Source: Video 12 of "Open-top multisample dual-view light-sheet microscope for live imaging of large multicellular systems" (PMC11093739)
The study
The authors build a light-sheet microscope that lights the sample from two sides and images it from two opposing sides, with the samples held in open-top chambers. They try it on organoids, gastruloids and Hydra.

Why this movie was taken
It belongs to the part on imaging many sample positions in one run. Mouse intestinal organoids express H2B-mCherry, a fluorescent histone that marks cell nuclei (magenta, the only channel). No drug treatment is mentioned for this movie. The frames show a 5 by 5 grid of 25 panels sharing one clock and one scale bar; presumably each panel is a separate position. Each panel is a maximum intensity projection along z, so depth is flattened. The clock runs from 0 to 21 h 30 min. The supplementary table, whose video numbers differ from the captions, has a matching entry: 181 planes 2 µm apart, every 10 min for 21.5 h, 561 nm laser. Scale bar 100 µm.

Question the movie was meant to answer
Can many intestinal organoids be followed in parallel over this period, and what do their shapes and nuclear signal do over time?

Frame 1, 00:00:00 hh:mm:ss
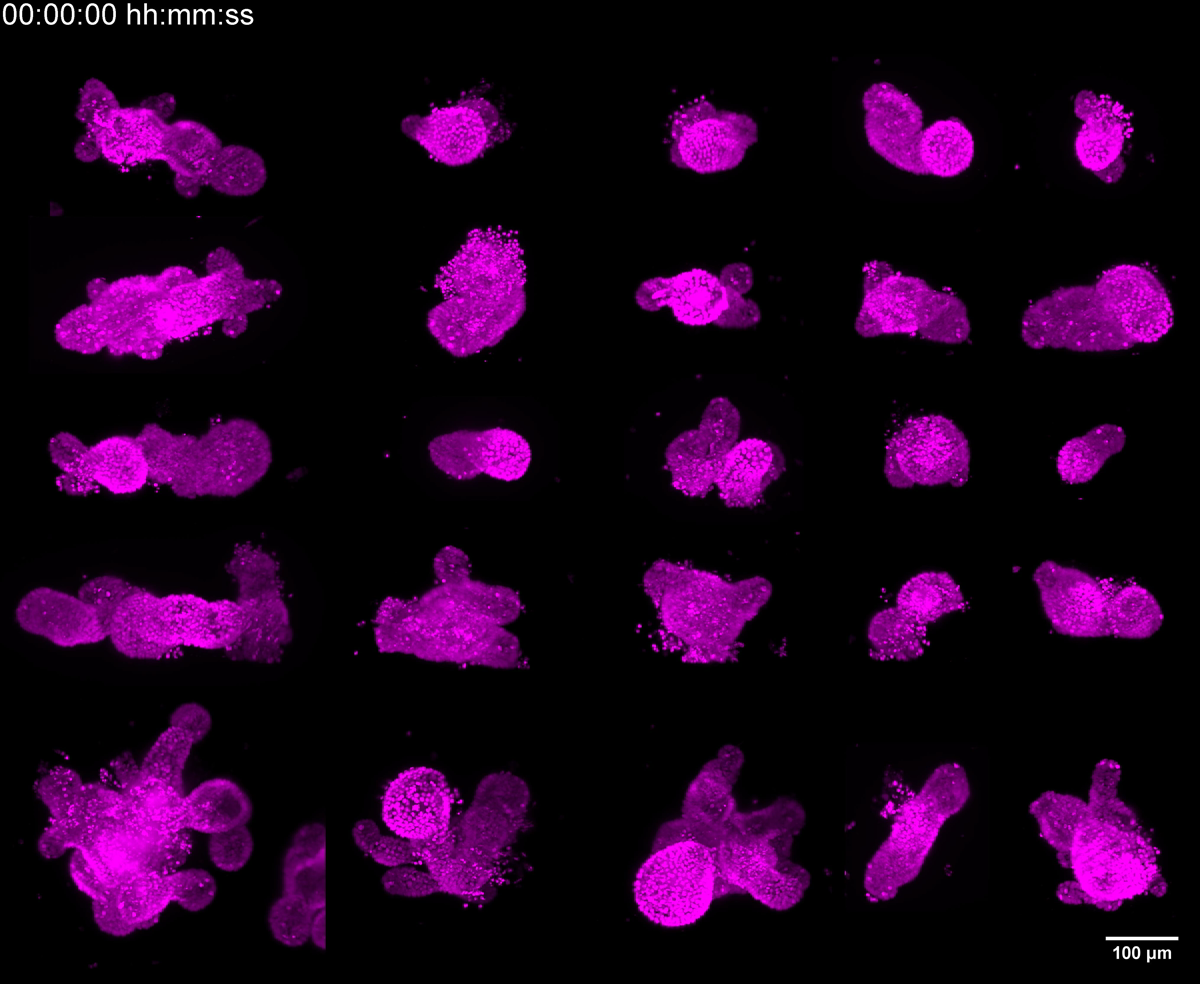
Mouse intestinal organoids are closed tubes and cysts of a single-layered epithelium around a lumen. In established cultures, Lgr5+ stem cells and Paneth cells occupy budding crypts, Wnt and Notch signalling keep the crypt cells dividing, and their progeny move into a villus-like region, differentiate and are eventually shed, normally into the lumen. H2B-mCherry labels chromatin, so it can report nuclear spacing, mitosis and the condensed nuclei of dying cells, but not cell identity. The experiment asks how growth, budding and cell loss play out in parallel across many organoids without drug treatment.

At the start, the population is already diverse: some organoids are short, with one or two lobes, while the largest carry several finger-like buds, consistent with crypts. Many contain a rounded domain with bright, separately resolved nuclei beside dimmer lobes whose nuclei blend together. The bright domains are probably villus-like, with the stable histone accumulating in cells that divide little and diluting in cycling crypt cells; uneven transgene expression or depth could also contribute. Bright, loose nuclei cluster along several organoids, probably shed or dying cells, although the projection cannot always separate those outside from those in the lumen. One frame cannot show which domains are growing or swelling.

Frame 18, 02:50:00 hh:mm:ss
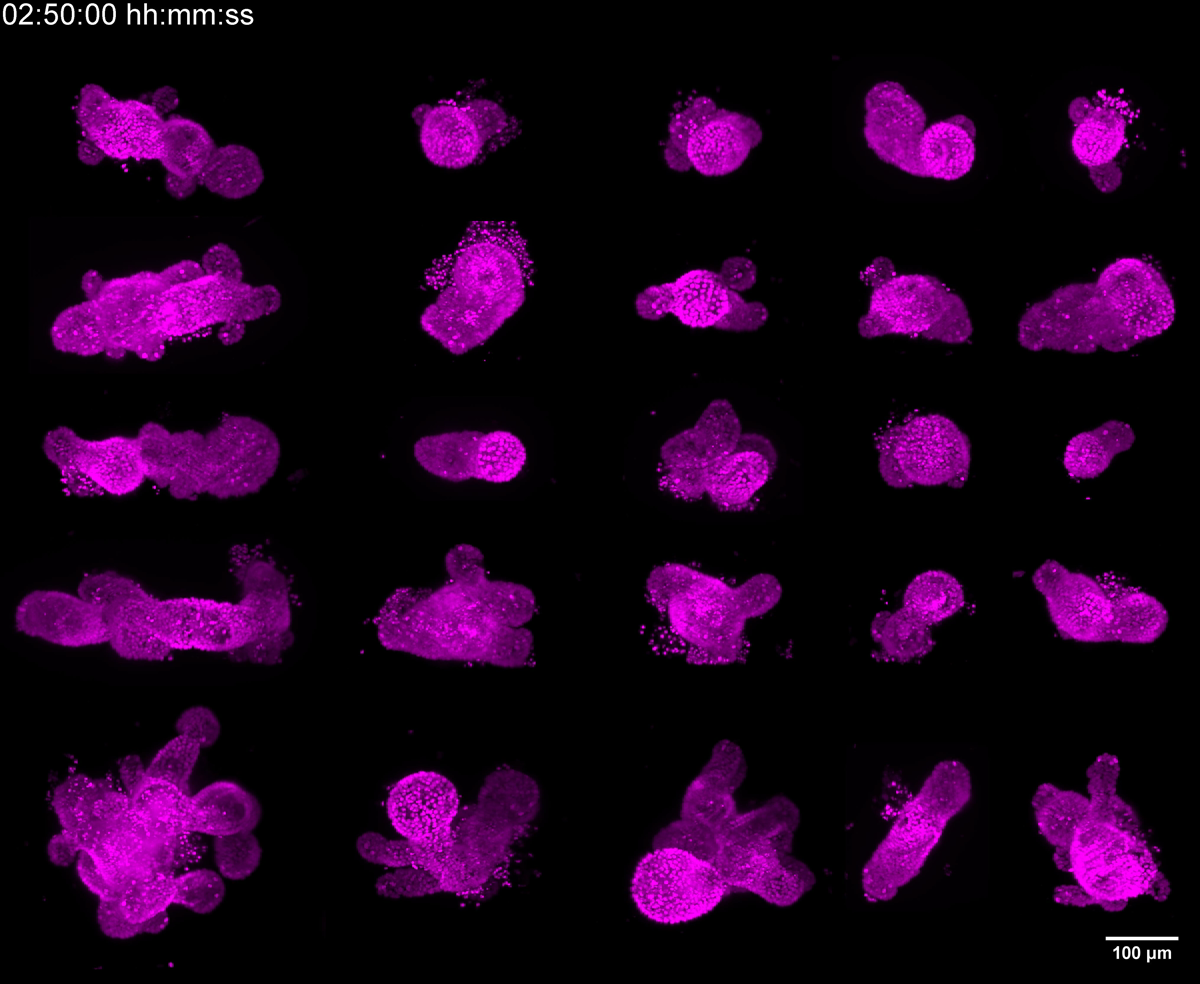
The organoids have begun to grow: most enlarge in projection over the first three hours, typically by about 6%, while the epithelium keeps its basic plan. In the second row's debris-capped organoid, a rounded domain becomes distinct beneath the loose nuclei, which spread around it. The epithelium there is probably rounding up or lifting as fluid enters the lumen, though rotation could also expose it. A dim bud appears beside the bright dome of the top row's fourth organoid, consistent with crypt outgrowth driven by dividing cells, although single divisions cannot be seen here.

Several bright domes now show separate nuclei with darker gaps. Much of this is probably falling signal, because many of their nuclei were clipped at the display maximum at first; the dome beside the finger-like buds keeps a diameter of about 100-107 µm, so swelling does not explain it. The large bottom-row sphere starts to draw out toward its budded body. Bright and dim regions stay in place, so any turnover between these presumed villus-like and crypt-like domains is slow on this timescale. Loose nuclei persist beside the epithelium, but their movement does not by itself show new cell death.

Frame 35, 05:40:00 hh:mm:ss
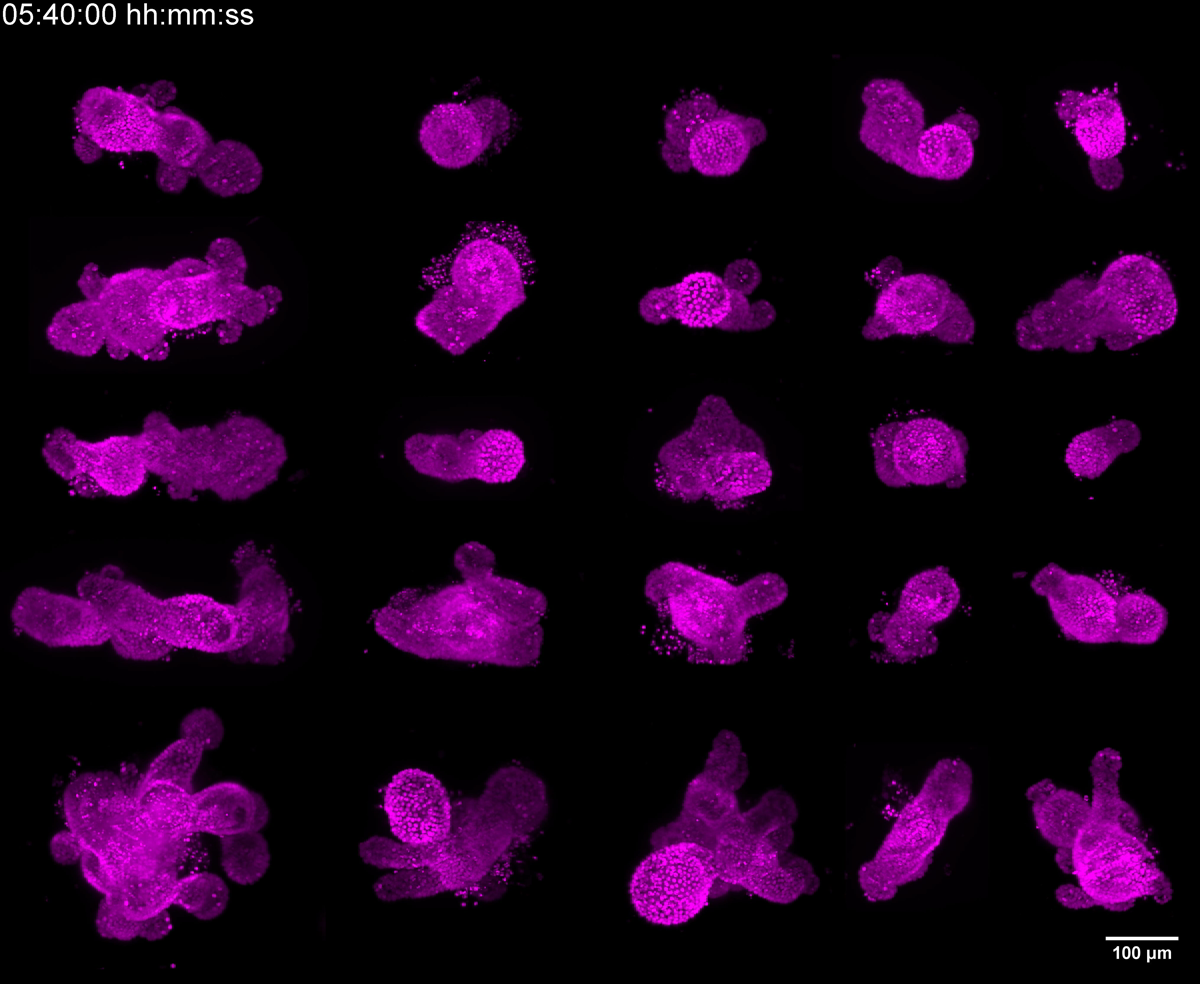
The organoids are now reshaping independently: some presumed villus-like domes round up while others tighten. In the debris-capped organoid, the dome continues to round and a notch separates it from the body below, which strengthens the case for local epithelial remodelling. One corner of that body also brightens and begins to protrude while the rest dims, perhaps an early bud with crowded nuclei.

The large bottom-row sphere tapers into its budded body until about 04:20, as if the neck were opening, then becomes round again by 05:40. The bright dome beside the finger-like buds holds about 105 µm until 04:20, then narrows within an hour to an oval that fits a diameter near 90 µm, without collapse. Slow fluid loss, actomyosin contraction or turning of the dome could each explain this. Because neighbours change in opposite directions, a shared culture-wide cue is less likely than a local balance between lumen pressure and epithelial tension.

The dim lobe of the third row's bright-domed organoid lengthens and its free end starts to narrow, consistent with early crypt shaping. Loose nuclei become fewer beside the top row's last organoid but stay dense over the debris-capped one, so clearance is local.

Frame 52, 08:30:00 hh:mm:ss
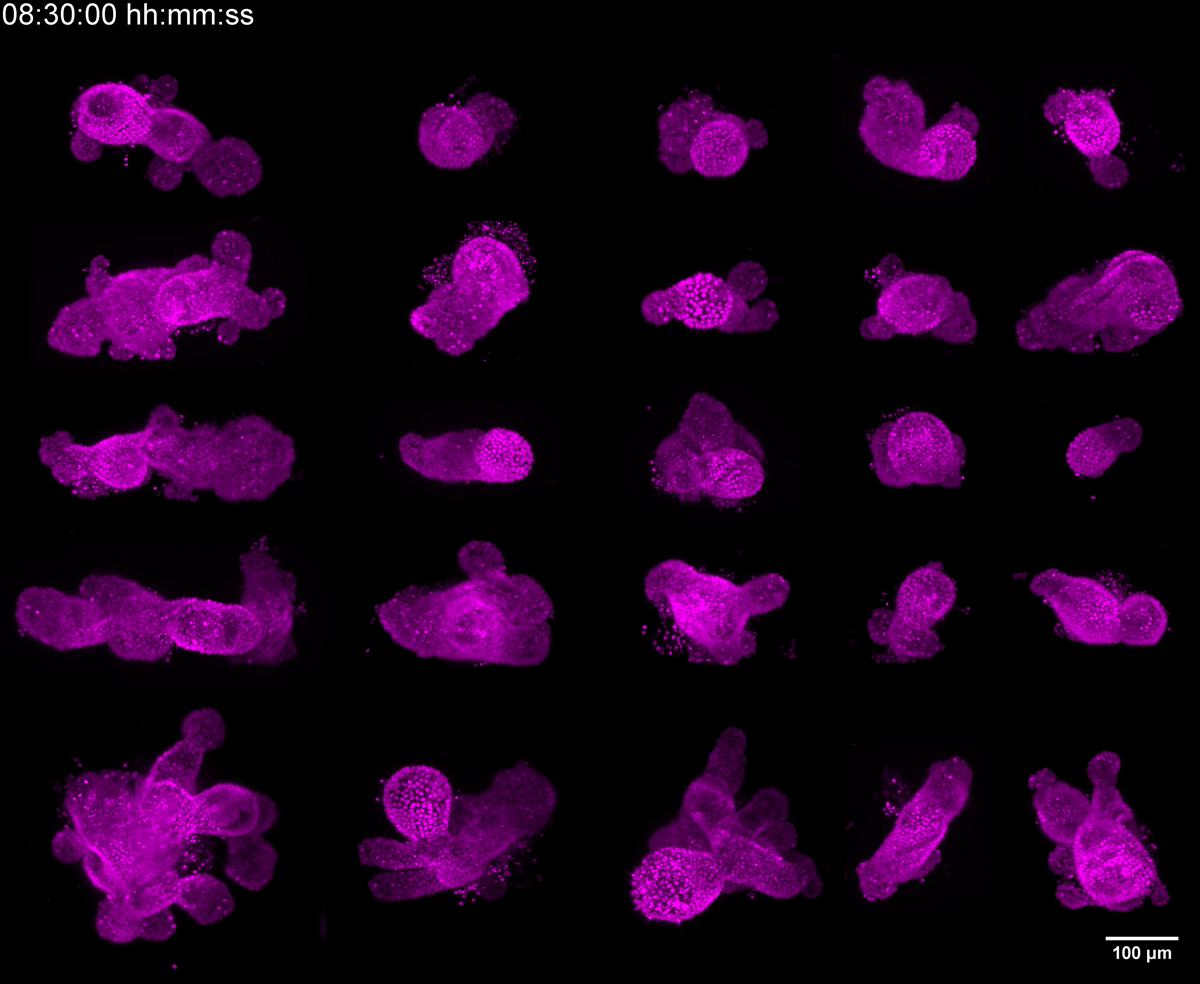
Several presumed villus-like domes now change shape on a scale of tens of minutes to a few hours, probably as lumen pressure and epithelial tension shift against each other. The dome beside the finger-like buds rounds up to about 105 µm by 07:00, tightens again to 95 µm near 08:00 and is re-rounding at 08:30, so its earlier narrowing was one phase of a repeated change rather than the start of a collapse. Turning on its narrow base remains possible.

The large bottom-row sphere stays round until about 07:30, then tapers into the budded body a second time. Fluid passing through a widening neck, or local contraction, could do this. Around 08:10-08:30 individual nuclei also begin to stick out from its formerly smooth outline, so some cells there may be loosening from the wall.

The large cystic organoid in the second row develops longer creases near its neck while a cleft on its underside sets off a dim bud. Its projected area still rises, so the creasing need not mean lumen loss; wall contraction or growth pushing the epithelium into folds would also fit. Buds persist throughout, so these changes do not disrupt the overall crypt pattern.

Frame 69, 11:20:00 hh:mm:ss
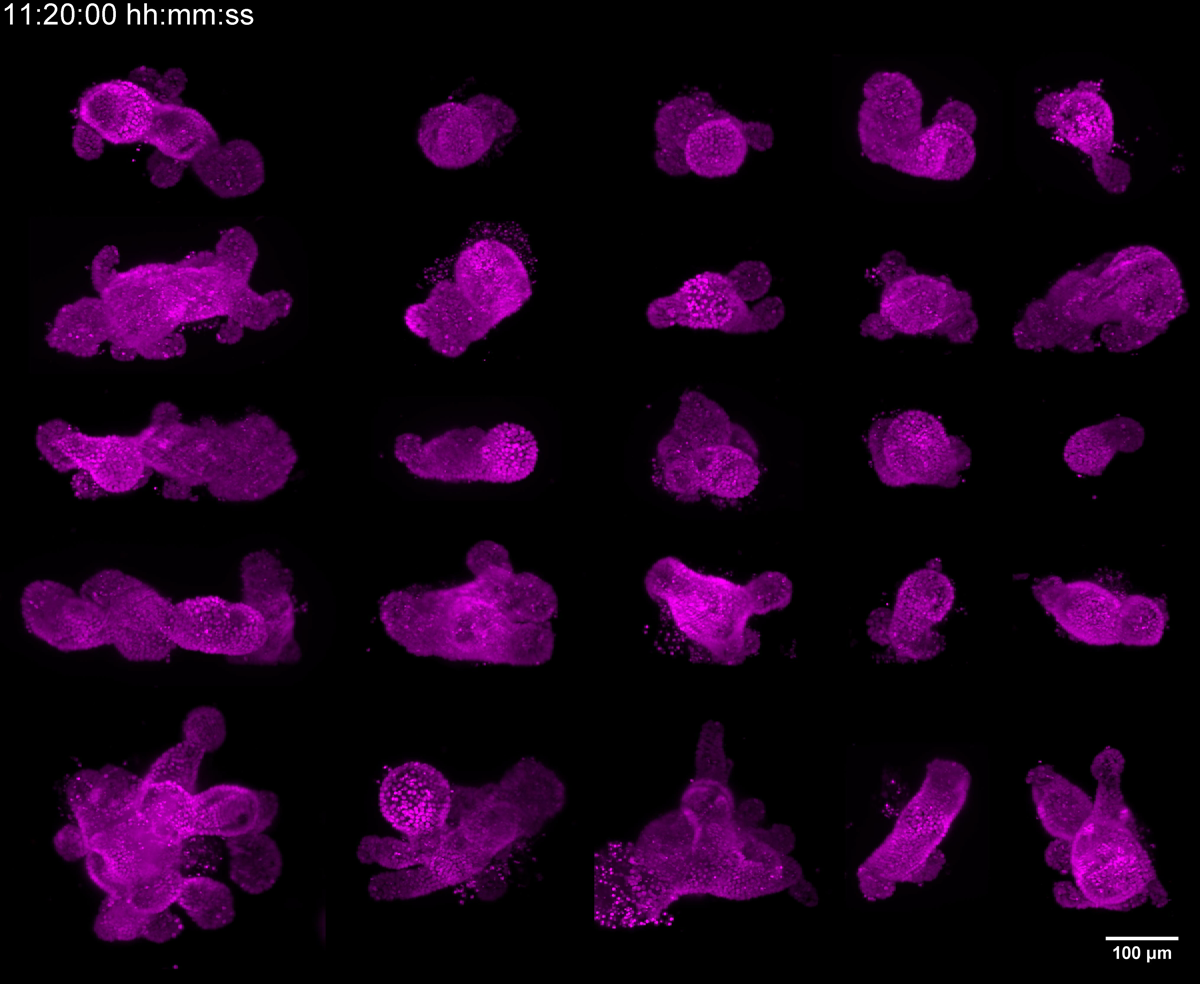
One presumed villus-like dome is now losing its epithelial integrity while the attached crypt-like buds survive. In the large bottom-row sphere, the outline becomes ragged from about 10:10, its nuclei spread outward by 10:30, and by 11:20 they lie in a loose, widely scattered field, partly beyond the imaged area. Cells there are probably losing their junctions and being shed or dying, perhaps after the wall ruptured; H2B alone cannot distinguish these. The taper I attributed to fluid redistribution or contraction may instead have been an early stage of this failure. The rest of the organoid responds too: as the dome fails, the adjoining body broadens into a wide triangular sheet and the arms behind it shorten into small round buds, consistent with a mechanically linked wall and lumen rearranging once the dome gives way.

The neighbouring dome beside the finger-like buds narrows near 10:00 and rounds again by 11:00, with no clear change in the number of nuclei per area, so there is no sign that its cell layer is thinning. Meanwhile several buds gain sharper necks: at the far end of the third row's bright-domed organoid, and in the top row's last organoid, whose round bud now hangs on a thin stalk.

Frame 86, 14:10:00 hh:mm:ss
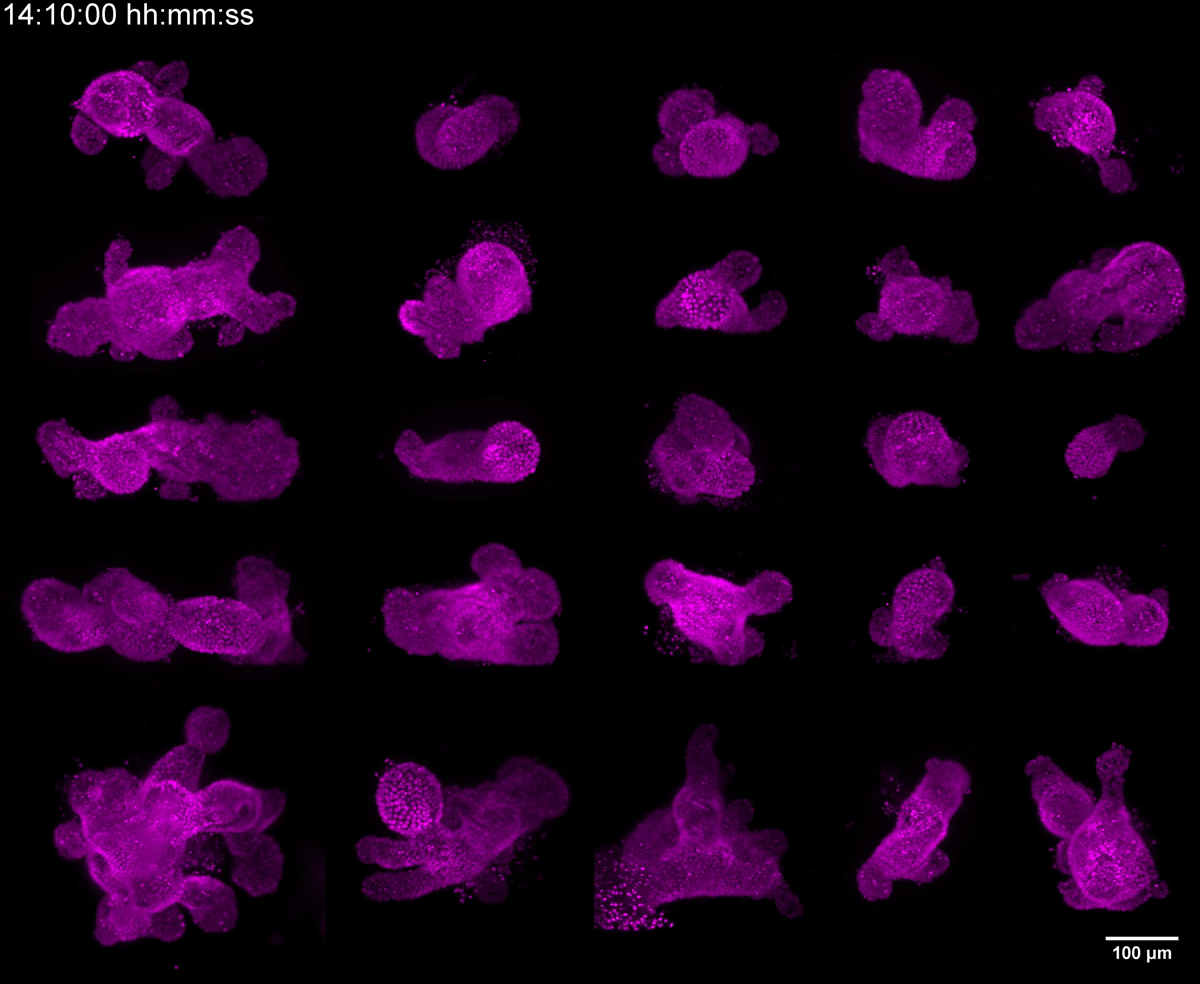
The crypt-like epithelium keeps shaping new lobes while the failed dome's cells linger outside it. In the debris-capped organoid, clefts gradually divide the smooth body below the dome into several lobes. The bottom row's straight tube rounds up a side bud near one end and gains constrictions, and a small bud rises from the top row's last organoid. In other work, crypt morphogenesis combines apical actomyosin constriction in the crypt with lumen osmotic forces (PMC11999871); that probably applies here, although H2B shows only the resulting folding.

At the failed dome, the scattered nuclei grow dimmer but not clearly fewer, consistent with slow chromatin breakdown. The attached body draws its lower margin into a smooth edge and extends a slender bud at its far corner, so the failure has not spread. The neighbouring round dome narrows twice, near 12:00 and 13:50, and reaches about 105 µm in between, without rupture.

The second row's creased cyst gradually softens its folds while its projected area keeps rising slightly. In the second row's third organoid, the dome broadens into the lobe beside it and the waist between them is lost, so a narrow neck can also reopen.

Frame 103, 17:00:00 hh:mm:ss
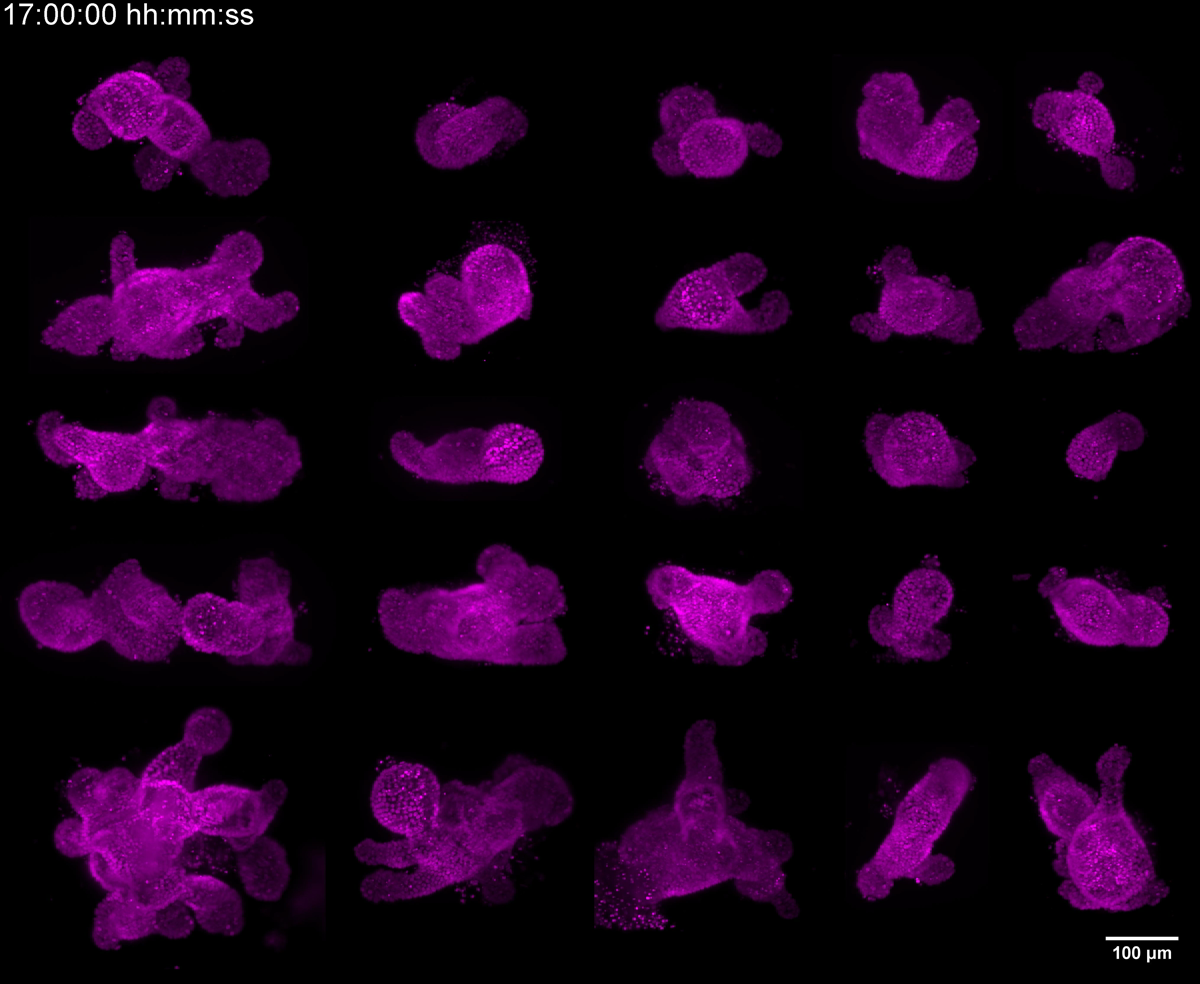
The strongest remodelling is now in the fourth row's first organoid, where a presumed villus-like segment pulls itself into a compact dome. It stays a long oval until about 15:30, then its end beside the neighbouring lobe draws in within roughly an hour, opening a deep cleft and leaving a nearly round dome that overlaps a smaller one. This quick change without scattering nuclei fits contraction of the wall around a shrinking or redistributed lumen, though turning toward the viewer could contribute. The neighbouring lobe sends out a small pointed bud over the same hours.

Shape change remains reversible. The bottom row's straight tube smooths out while its side bud stands clearer, so the constrictions I linked to crypt shaping were at least partly transient, perhaps contraction. The round dome beside the finger-like buds narrows once more near 15:50 and is full again by 17:00. Its widest and narrowest states have been returning about every two hours, which suggests a rhythmic process rather than random jostling. Elsewhere, buds persist, and a slender one in the second row's first organoid extends, consistent with continued outgrowth.

The failed dome's nuclei now become fewer as well as dimmer, beside an intact body.

